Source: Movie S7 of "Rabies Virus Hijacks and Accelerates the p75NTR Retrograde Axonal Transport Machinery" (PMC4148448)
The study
The authors grow dorsal root ganglion (DRG) explants from E12.5–13.5 mouse embryos in microfluidic chambers, where axons cross narrow grooves (typically 2–5 axons each) into a separate distal compartment. They add fluorescent rabies virus (RABV) to the distal axons and film particles in the grooves, to study how the virus uses axonal transport.

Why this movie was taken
It is part of the work on which neuronal receptors may accompany the virus. It is a single-panel, three-colour merge of live axons: EGFP-RABV (green), p75NTR, the general neurotrophin receptor (red), and TrkA, the specific NGF receptor (blue). Both receptors are labelled with fluorescent antibodies to their extracellular parts. No knockdown is described for this movie. Spinning disc confocal, 60× lens, one frame every 2 s; channels are taken one after another, about 100–400 ms apart. Playback is 10 frames per second. No clock or scale bar is visible in the frames supplied, and which end faces the cell body is not stated.

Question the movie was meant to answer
How do virus particles and each of the two receptors behave along the axons, and do their signals coincide or stay separate over time?

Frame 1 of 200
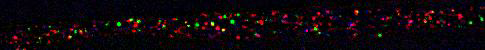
A small bundle of embryonic sensory axons, probably two to five, is carrying rabies virus and neurotrophin receptors through a groove. In sensory neurons generally, NGF captured at axon tips binds TrkA and p75NTR, is endocytosed, and travels in signalling endosomes that dynein pulls along microtubules to the cell body, where the signal supports survival. Rabies virus also needs dynein to reach the soma, and its glycoprotein can bind p75NTR, so it could enter by this receptor and share its carrier. The movie tests whether virus moves with p75NTR, with TrkA, with both or alone.

All three labels are already punctate along the bundle. p75NTR puncta are the most numerous, TrkA is sparser and fainter, and EGFP-RABV forms scattered bright spots. Because the antibodies bind extracellular domains, a receptor punctum may be an endosome or a surface cluster. Some virus spots overlap p75NTR and a few p75NTR puncta also carry TrkA, while other virus spots show no obvious receptor. With several axons packed together, overlap can be chance; conversely, sequential channel capture can split a fast shared carrier into neighbouring spots, like the virus–p75NTR pairs in the close-up. Only movement in step will show true co-transport, and one frame cannot reveal direction.

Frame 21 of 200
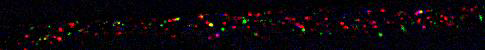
The axons already move virus and receptors in sustained, one-way runs. About 10 s ago a spot with virus, p75NTR and TrkA entered at one end, and it has since covered about an eighth of the visible bundle. Virus and p75NTR keep together, with TrkA slightly ahead, so this looks like motor-driven shared transport, although TrkA might ride on a second carrier alongside. Earlier, a virus with no clear receptor signal ran about a seventh of the bundle the same way in about 12 s, then parked. p75NTR puncta also shift mainly in this direction, and one stretch rich in p75NTR nearly empties, which fits carriers leaving in irregular traffic.

Other virus hardly moves. One mid-bundle spot holds p75NTR throughout, so the two probably share a stalled endosome or a surface site. Its close neighbour starts with p75NTR but ends as mostly virus alone, perhaps because a passing receptor carrier moved on. Another virus without clear p75NTR creeps against the main traffic, too slowly for sustained motor-driven transport. The movie does not label the soma end, so calling the main direction retrograde is still a guess.

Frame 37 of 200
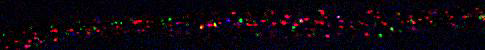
Virus and p75NTR now travel together. The mixed spot that entered earlier is followed for about 32 s over a quarter of the visible bundle, pausing once for several seconds, with virus and p75NTR overlapping as it goes. This favours a shared endosome on a motor, probably dynein, and p75NTR–TrkA carriers without obvious virus head the same way, so that is probably toward the soma.

TrkA does not all stay with it. A TrkA-rich punctum with very little p75NTR pulls away from its leading side and covers about a third of the bundle in 20 s, then slows to a near-stop after overlapping a parked mid-bundle virus. The gap grows far beyond what sequential capture could produce, so this is a separate carrier, either travelling alongside at first or split from the mixed one.

A virus long parked beside the mid-bundle virus–p75NTR spot sets off as p75NTR signal builds up on it, and the two move on together for about 10 s. The neighbour stays behind. The p75NTR carrier may have captured the virus, or crowding there may only make it look so.

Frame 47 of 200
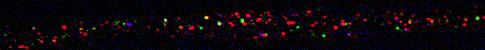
Three kinds of carrier now run the same way along the bundle, the direction earlier taken as probably toward the soma. A virus–p75NTR spot advances almost without pause for about 16 s and passes a parked virus without collecting it. That virus may sit in another axon, at the surface, or in an endosome without active motors. This second mixed carrier strengthens the case for shared transport, although TrkA is not evident in it.

p75NTR is not visible on every moving virus, however. A long-parked virus with no clear receptor signal sets off, covers about an eighth of the bundle and then stalls. It may use a different receptor or carry p75NTR that is unlabelled or too dim. By contrast, the virus that had set off with p75NTR probably stops just as the p75NTR signal leaves it.

TrkA also travels apart from p75NTR: the TrkA-rich punctum that had slowed beside the mid-bundle virus creeps, then accelerates across about a fifth of the bundle with p75NTR barely detectable. Other TrkA–p75NTR carriers move too, and one ends touching a virus-like spot, which could be a crossing. The mid-bundle virus–p75NTR spot remains parked.

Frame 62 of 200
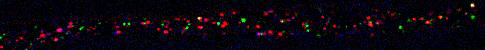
The axons now show that carrying receptors does not guarantee movement. Near one end, a bright spot with virus, p75NTR and TrkA appears, shifts slightly, then stays put for about 14 s. It could be a stalled endosome, a surface cluster or sticky antibody-labelled material, so coincidence of all three is not evidence of shared transport.

Parked virus mid-bundle gains and loses p75NTR overlap at its edge without moving, which fits receptor carriers passing, perhaps in a neighbouring axon. Meanwhile p75NTR puncta along one side of the bundle run steadily in the established direction, and a TrkA-rich carrier moves the same way, ending beside a faint stationary virus spot, probably another crossing.

Virus can also switch state. The virus–p75NTR carrier that ran into mid-bundle in the last interval has halted there for about 24 s and then takes one small step in the transport direction, so a shared carrier can stop without losing its receptor. The older virus–p75NTR spot just behind it has not moved. A receptor-poor particle moves a short way as p75NTR puncta arrive at its edge, and stops beside another parked virus.

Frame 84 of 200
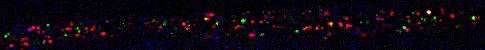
Motors have probably now engaged the parked carrier with virus, p75NTR and TrkA signal near one end. After staying almost still for about 30 s, it sets off in the established direction, probably toward the soma. Its signals separate partly as it starts, TrkA farthest ahead, which sequential capture of a moving object could cause, then coincide again farther along. A paused endosome, probably restarted by dynein, now fits better than a sticky or fixed surface cluster, and this is the clearest candidate so far for a carrier of virus and both receptors.

A virus–p75NTR carrier that starts behind mid-bundle also runs that way. It covers more than a fifth of the visible bundle in about 32 s, halting once for several seconds on the way, keeps its p75NTR throughout, and then parks.

The virus–p75NTR carrier that had halted mid-bundle only moves back and forth, with little net progress, so its earlier step did not begin sustained transport. Weak or opposing motors, or a loose tether, could explain this. A nearby receptor-poor virus stays parked, with p75NTR only briefly overlapping its edge, still consistent with passing carriers.

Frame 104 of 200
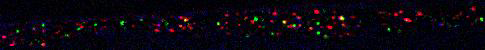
The virus–p75NTR carrier that had run up from behind mid-bundle and parked now resumes sustained transport. It holds its place for about 14 s, then covers about a tenth of the visible bundle in the established direction, slowing at the end, with virus and p75NTR together throughout. It is therefore a paused endosome, not a fixed surface cluster.

The carrier that had only moved back and forth farther ahead makes a short run of about 8 s, then parks again. The carrier with virus, p75NTR and TrkA signal continues the same way, stopping for roughly 14 s before advancing again; its signals spread when it moves and reunite when it stops, which supports a shared carrier. Such stop-and-go travel fits dynein being interrupted by obstacles, tethers or opposing motors, and NGF-carrying vesicles in other sensory axons also stop and go [PMC4735336].

Virus is not required for this movement: a p75NTR-rich carrier without obvious virus travels ahead of the triple-labelled one. Meanwhile, the bright receptor-poor virus parked mid-bundle steps backwards by about 2% of the bundle within 2 s and stays there, perhaps a brief kinesin pull or a released tether.

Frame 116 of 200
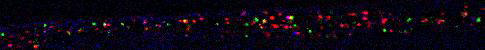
The carrier with virus, p75NTR and TrkA signal is still under motor pull, but its speed depends on brief bursts. It creeps in the established direction for about 20 s, nearly stopping once, then covers more ground in the last 4 s than in all the time before. During that burst its signals spread along the travel axis, receptors ahead of virus. Sequential capture of a fast carrier would produce this, so I do not read it as virus detaching. Dynein freed from an obstacle or opposing drag could explain the change.

A virus–p75NTR carrier ahead of it shows a similar pattern, waiting about 16 s, then probably jumping forward and stopping again.

In contrast, a p75NTR-rich carrier reaches a virus that only jiggles in place, overlaps it, and seems to pass on without it, so contact alone does not recruit virus. One receptor-poor virus makes a single short step after about 16 s parked; other virus, with or without p75NTR, stays put.

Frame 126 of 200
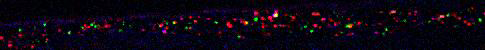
A TrkA-rich carrier that also holds p75NTR makes the longest clear run of this interval, about a quarter of the visible bundle in 20 s in the established direction. It overlaps a parked virus with little receptor signal about halfway. That virus then sits slightly forward and stays there as the carrier continues, so contact may have nudged or briefly pulled it, but did not recruit it.

The carrier with virus, p75NTR and TrkA signal barely advances and steps back slightly between forward steps, before a larger move in the last 4 s. Its signals reunite while it is slow and spread again with that move, further support for capture delay rather than virus detaching. Opposing motors or a loose tether could cause the backsteps.

A virus–p75NTR carrier slips past a parked virus, briefly overlapping it. Another holds still for about 14 s, then creeps forward. Several receptor-poor viruses do not move, so many encounters in these axons remain crossings.

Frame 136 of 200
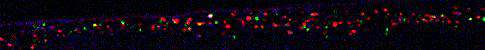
The carrier with virus, p75NTR and TrkA has gone from hesitant bursts to a sustained run, so its motors are probably no longer held back. Apart from a near-pause about 6 s in, it advances at nearly every moment, covering about an eighth of the visible bundle in the established direction before slowing. TrkA signal leads the virus during the run, then all three signals coincide near its end, again matching capture delay on one shared endosome.

It passes a bright virus that stays parked. A virus–p75NTR carrier starting at mid-bundle does the same: it overlaps another stationary virus, emerges ahead and nearly stops, leaving that virus in place. Moving carriers therefore do not collect these viruses, which may lie in other axons or lack engaged motors.

The TrkA–p75NTR carrier without obvious virus keeps going from the last interval and adds another tenth of the bundle in about 10 s before it can no longer be followed. Over the two intervals it has covered more than a third of the bundle in 30 s with hardly a pause. One virus–p75NTR spot hardly moves, so receptor overlap still does not predict movement. A faint, continuous TrkA signal is also appearing along one edge of the bundle; it does not travel, so it is probably antibody on the axon surface or groove wall.

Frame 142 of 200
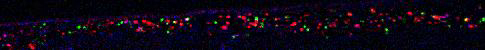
The carrier with virus, p75NTR and TrkA falls back to a slow creep, then bursts forward, so its release from restraint last interval was only temporary. It edges in the established direction for about 8 s, then covers roughly two and a half times that distance in the last 4 s. Its three signals coincide while it creeps, spread as the burst starts and largely reunite by the end, again consistent with capture delay on one endosome. Dynein pulling intermittently against drag or opposing motors could produce this rhythm.

A p75NTR carrier without obvious virus appears to run the same way for about 6 s, while several receptor-poor viruses stay parked and one virus–p75NTR spot near the bundle's rear end only creeps.

Another receptor-poor virus holds its site for about 10 s as p75NTR and TrkA–p75NTR carriers pass beside it. At the end, receptor signal occupies its place and the virus is no longer distinct. It may be masked, out of focus or moved, so I would not call this recruitment.

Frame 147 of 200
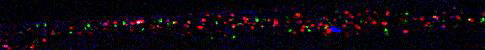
The carrier with virus, p75NTR and TrkA turns its burst into a short run, then halts. It covers roughly a tenth of the visible bundle in the established direction, nearly all in the first 6 s, and barely moves in the last 4 s. Its TrkA signal leads at full speed and rejoins the others as it slows, as expected if one endosome outpaces channel capture. It passes a stationary virus–p75NTR spot and then a receptor-poor virus, and both remain behind. Dynein is probably meeting drag or opposing motors again, but the frames cannot show which.

Behind mid-bundle, a virus along the bundle's edge also advances in the same direction with p75NTR signal that is faint at most. Several other viruses stay parked, including one that carries p75NTR.

A dim virus-like spot along the opposite edge shifts backwards within 4 s without obvious receptors, then drifts forward again, so it is more likely a loose or out-of-focus particle than anterograde transport. A large antibody-labelled aggregate sweeps in from outside the bundle within 2–4 s, so its sudden TrkA-bright patch is probably debris, not receptor clustering.

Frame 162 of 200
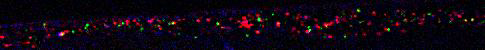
The carrier with virus, p75NTR and TrkA escapes another pause into a sustained run. It slows to a creep about 4–14 s in, then advances steadily for the last 16 s, covering about a sixth of the visible bundle over the interval. It passes a parked virus, which stays behind while p75NTR and TrkA continue; the moving virus is hard to separate from the parked one at the crossing, but all three signals largely coincide at the end. This again fits one endosome on intermittently hindered dynein.

The virus along the bundle's edge keeps moving the same way, runs, nearly stops for about 8 s and runs again, covering about a tenth of the bundle. Its p75NTR signal is faint at most, so weak receptor labelling does not mean immobility.

Several mid-bundle viruses stay parked, one amid p75NTR. Beside another, p75NTR gathers into a persistent cluster that is largest at the end, perhaps carriers queuing at an obstacle, though antibody aggregate is possible. The p75NTR–TrkA mass that appears briefly beside the axons is the debris seen earlier: it slides backwards along the bundle at constant speed, faster than any carrier, and leaves, so it is drifting in the fluid.

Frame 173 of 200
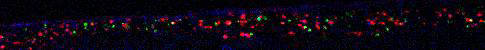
The compact p75NTR cluster beside a parked mid-bundle virus loosens within about 4 s into separate puncta, and several of them appear to continue in the established direction while others still arrive. The site itself stays rich in p75NTR, so this is turnover more than dispersal. It makes an antibody aggregate less likely and favours receptor carriers bunching at a crowded site, then being pulled away, probably by dynein. The parked virus does not leave with them.

Nearby, a p75NTR carrier with some TrkA waits about 10 s, then advances steadily past a receptor-poor virus, overlapping it briefly and leaving it behind, so waiting next to virus does not recruit it either.

The edge-running virus, now with some p75NTR signal, continues for about 10 s before its match becomes uncertain. The carrier with virus, p75NTR and TrkA keeps moving for about 4 s while its virus signal fades, then is lost in the crowd near the front end, probably heading out of view. Two virus–p75NTR spots remain parked.

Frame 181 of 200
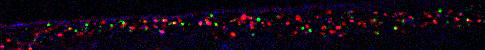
The axons keep moving receptors and virus independently as well as together. The TrkA–p75NTR carrier that had waited mid-bundle keeps running in the established direction low in the bundle, without obvious virus, fastest part-way through, and almost halts after covering about an eighth of the visible bundle in about 16 s. TrkA leads p75NTR at speed and merges with it on slowing, the same capture delay as before. A second p75NTR-rich carrier just behind it parks instead, so neighbours in the same part of the bundle switch state separately. The receptor-poor virus beside their path stays behind.

One virus with no clear receptor signal comes into view at the rear end, creeps, then accelerates along the edge over nearly a tenth of the bundle. It is probably motor-driven, perhaps using another receptor or p75NTR too dim to see.

Meanwhile a virus–p75NTR spot near that end stays parked, and another virus slips slightly backwards, then gains p75NTR overlap without advancing. p75NTR stays dense beside the parked mid-bundle virus as puncta rearrange, supporting a crowded site where carriers queue and turn over.

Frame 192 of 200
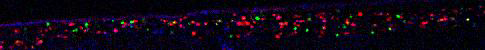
Motors keep switching on and off on individual carriers, and the receptors again do not predict which virus moves. A p75NTR-rich carrier without obvious virus waits for about 8 s just ahead of mid-bundle, then runs in the established direction and is fastest in the last seconds, covering about 8% of the visible bundle. This fits dynein being freed from a restraint. A virus with at most weak receptor signal probably follows behind it in shorter, separate steps.

The edge-running virus slows after a fast start and pauses twice before moving on. p75NTR overlaps it only for moments, usually while it is slow or still, and for most of its path none is clear, so it is probably motor-driven without a visible receptor and meets p75NTR carriers in passing. Near the front end, a virus–p75NTR carrier probably creeps, runs and slows again, though crowding blurs its last position.

Two neighbouring viruses behind mid-bundle shift early, one probably backwards first, then both park while p75NTR carriers gather and pass nearby. The virus–p75NTR spot at the rear end still does not move.

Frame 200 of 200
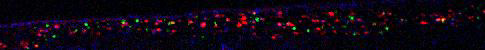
The virus–p75NTR carrier parked near the rear end is finally released, after about two minutes, probably as dynein pull overcomes whatever held it. It hardly moves for the first 2 s, then advances haltingly through other p75NTR puncta, covering about 5% of the visible bundle in the established direction. Virus and p75NTR largely coincide at the end, so this too was probably a paused endosome, not a fixed surface cluster.

The edge-running virus covers nearly twice that distance. p75NTR signal joins it for about 8 s, spanning its fastest burst, and is gone again as it nearly stops. This could be a brief ride with a p75NTR carrier, although it moved without one before and a crossing is not excluded. A p75NTR-rich carrier without obvious virus also waits, accelerates and slows.

One receptor-poor virus steps forward, then travels backwards by about 5% over some 10 s before stopping. It can be followed almost frame by frame, so this is the clearest reversal so far and could reflect kinesin winning over dynein.

Several mid-bundle viruses remain parked. Overall, p75NTR often accompanies moving virus and TrkA does so less often, but both receptors also travel without visible virus, and virus without clear receptor.

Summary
Sensory axons move neurotrophin receptors and rabies virus on carriers that start, stop and pass one another. Receptor traffic and nearly all clear virus runs go one way, probably toward the soma and driven by dynein, though the movie shows neither directly. By about 40 s a receptor-poor virus had run and parked, and a virus–p75NTR carrier was running; it covered more than a third of the bundle by about 72 s. A TrkA-rich, p75NTR-poor punctum left its side and crossed about two thirds of the bundle by about 98 s. A second virus–p75NTR carrier ran by about 92 s.

A carrier with virus, p75NTR and TrkA paused near one end at about 122 s and restarted by about 166 s. It then crossed most of the visible bundle by about 322 s in creeps, halts and bursts, passing parked viruses without collecting them. Its signals spread at speed and reunited when slow, as sequential capture of one endosome predicts. Another virus–p75NTR carrier ran, parked, left again by about 186 s, and one near the rear end departed by about 390 s after two minutes at rest. Over the second half, p75NTR built up beside a parked mid-bundle virus and stayed dense while puncta turned over.

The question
The movie answers this partly. Virus and p75NTR repeatedly move in step (frames 37, 47, 84, 104, 200), good evidence for shared carriers. Counted spot by spot, about two thirds of virus that was changing place lay on p75NTR, about half of parked virus did, and chance overlap was about one fifth. So p75NTR is commoner on moving virus, but does not guarantee movement. TrkA usually lies with p75NTR; with virus, the clear moving case is the triple-labelled carrier, followed through frames 62–162. The signals also stay separate: TrkA runs almost without p75NTR (37, 47), p75NTR and TrkA–p75NTR carriers run without obvious virus (126, 136, 181), virus runs without clear p75NTR (21, 47, 162, 181), and many overlaps are passing encounters (116, 126, 173). These are counts of spots, not of independent journeys, and crowding and dim labels limit them. The movie cannot show whether either receptor is needed, or whether it speeds transport.

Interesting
1. Parked virus–receptor carriers can restart (frames 84, 104, 200). They may be endosomes whose motors are restrained or not yet engaged. I am confident of the restarts, not their cause. Imaging dynein and microtubules, with acute dynein inhibition and an acid wash to strip surface antibody, would test this.

2. A parked virus set off as p75NTR built up on it and stopped as p75NTR left (frames 37, 47), and an edge-running virus carried p75NTR during its fastest burst (frame 200). Another movie of the same study shows a virus that waits until p75NTR arrives. Virus may board a passing p75NTR carrier, yet most encounters here left virus behind. I am fairly confident of the timing, less so of boarding. Single-axon grooves with simultaneous channels would show whether encounters within one axon change the odds.

3. Receptor-poor virus ran along the bundle's edge twice (frames 147–173 and 181–200), and others moved backwards (frames 104, 200). The runs could use another receptor or dim p75NTR; the reversals could reflect kinesin or slack tethers. I am confident of the movements, not of their motors. p75NTR-deficient axons, labelled alternative receptors, and faster imaging with kinesin inhibition would help.

